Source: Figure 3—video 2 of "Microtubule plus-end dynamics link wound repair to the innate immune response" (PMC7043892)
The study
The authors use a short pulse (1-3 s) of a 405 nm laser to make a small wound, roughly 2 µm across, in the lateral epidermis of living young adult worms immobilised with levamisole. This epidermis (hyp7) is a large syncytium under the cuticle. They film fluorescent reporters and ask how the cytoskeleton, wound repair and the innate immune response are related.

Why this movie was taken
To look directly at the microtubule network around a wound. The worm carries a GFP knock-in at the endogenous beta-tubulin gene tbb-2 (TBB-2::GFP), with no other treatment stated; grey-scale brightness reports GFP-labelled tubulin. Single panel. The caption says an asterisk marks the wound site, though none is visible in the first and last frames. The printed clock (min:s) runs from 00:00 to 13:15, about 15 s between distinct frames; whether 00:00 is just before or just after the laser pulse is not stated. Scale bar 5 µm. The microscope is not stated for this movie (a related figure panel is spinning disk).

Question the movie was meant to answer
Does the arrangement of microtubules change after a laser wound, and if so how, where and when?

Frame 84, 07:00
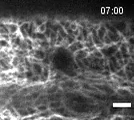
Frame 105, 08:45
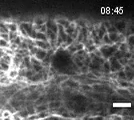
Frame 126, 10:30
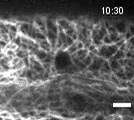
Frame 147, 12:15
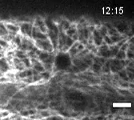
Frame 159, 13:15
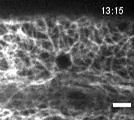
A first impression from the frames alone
Microtubule strands converge on an off-centre point at the wound margin, not on the gap centre. Seen: from about 07:30, straight strands from the apical side and the dense mesh meet near one shoulder of the gap. By 10:30-11:30 several end within a small area there. That orientation lasts to 13:15 although individual bundles break up, as the diagonal one does from about 12:45. The point lies a few micrometres from the bright branched junction that occupied mid-tissue at 00:00 and was lost with the wound. Established: epidermal microtubules here are mostly organised without centrosomes, from dispersed sites. Inference: one margin patch may capture or stabilise plus ends, or nucleate microtubules, so that a destroyed focus is rebuilt at the edge. The alternative is that older strands with a similar alignment are pulled taut by a contracting margin.

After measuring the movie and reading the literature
Microtubules point at a closing wound's rim
In one laser-wounded worm, microtubule strands end at several places on the rim of the closing wound and finish by pointing at its middle, not at one off-centre spot; the source paper already plots such spokes.

The strands are real, but the single off-centre focus failed its test, and its proposed mechanism cannot be tested here: there is no polarity, plus-end or minus-end marker in this recording.

In this one wound the tubulin gap shrinks from about 430 to 83 pixels. From about 7:30 two straight strands end at its upper-left shoulder while a bright diagonal one ends further along the rim. Angular profiles give five main late peaks, the strongest at lower left. These are several endings along a rim.

Which point do surrounding strands aim at? The measure found synthetic asters at both shoulder and centre. In 0 of 4 windows of the claimed interval was the shoulder significantly preferred; at 12:00-13:15 the wound centre was. The weak lean to the shoulder at 7:30-10:15 has intervals including zero. Best-point scores also fall within those of 40 gap-free windows from the MAPH-1 movie. By contrast none of 36 far centres in the same movie matched the late alignment on the wound centre.

One result cuts against a simple 'wounding makes spokes' account. Alignment on the same point was already 0.46 at 00:00, where a bright branched junction sat; it fell to about -0.1 near 5-6 min and returned to about 0.5. So this movie shows loss and recovery of radial order, in one wound, about the old junction's position. That junction was at the gap centre, about 4.4 um from the shoulder, so a focus rebuilt at the shoulder is not what is seen.

None of three other wounds in two microtubule movies showed one persistent off-centre convergence, and Fig 3D shows a ring. The MAPH-1 wounds also failed to show strong centre alignment with my measure, so I do not generalise the spokes from my own data.

The source paper does: Figure 3F plots 'Radial Fibers' outside an orthoradial ring, n = 3, though the text denies radial arrangement towards the wound. Figure 2-figure supplement 1F appears to project this recording with an arrow at this shoulder.

Whether strands are pulled by the margin or grow in is undecided. Early strands at similar angles favour pulling; growing tips, EB1 and turnover of orientation favour growth. Beyond the source paper, the nearest paper opened, PMC5053806, returned no peri-wound convergence. What is left as new is a brief, non-significant gathering at one shoulder, about 5%.

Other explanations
Contributors, not mutually exclusive.
1) Older strands drawn inward and straightened by a contracting margin. For: strands at 60-110 degrees early; rim and shoulder band move in together. Against: no fiducials; orientation similarity to 00:00 falls to 0.21 at 4-10 min then is 0.38, so much of the mesh turned over. About 45%.
2) Plus ends growing in and stalling at the rim. For: tips growing and retracting, EB1 at wounds, plus-end speed 0.26 to 0.16 um/s after wounding. Against: the paper finds comet angles not directed to the wound. About 35%.
3) Chance alignment or the near-circumferential order close to the muscle quadrant. For: gap-free windows give similar best-point scores and 00:00 was already radial here. Against: 0 of 36 far centres match late. About 30%.
4) One shoulder patch capturing or nucleating microtubules and rebuilding the lost junction. For: local brightening from 7 min, two ends close together; orientation similarity to 00:00 partly returns late at the wound (0.21 to 0.38) and not at far areas (0.25 to 0.28; 0.24 to 0.20). Against: that recovered order points at the old centre, not the shoulder; several endpoints; 0 of 3 other wounds. No polarity or minus-end marker, so mechanism cannot be tested. About 5%.
5) Focus change revealing another layer: not excludable in one plane. About 15%.

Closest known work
PMC7043892 (opened; source): radial fibres outside an orthoradial ring, this wound's shoulder arrowed. Left over: only the off-centre single focus, which failed the test, and an unreplicated loss and recovery of radial order in one wound. PMC5053806 (opened, passages): DAPK-1/Patronin, epidermal microtubules and wound repair; no peri-wound strand convergence in passages returned. PMC7855202 (opened, passages): review saying how microtubule dynamics regulate closure is little understood. PMC6514414, PMC4608005 (abstracts only): non-centrosomal epidermal microtubule nucleation/assembly, no wounding.

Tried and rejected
First convergence map: maximum followed the seam edge and its annulus included the rim; discarded. Upper-left-only fit: poorly constrained, late optimum at the search boundary, but again the centre beats the shoulder late. All-angle fit: best point drawn to the lower left (51-53, 75-77); again not the shoulder. MAPH-1 fits: search limits. My earlier wording that strands 'become' radial is withdrawn, because 00:00 was already radial.

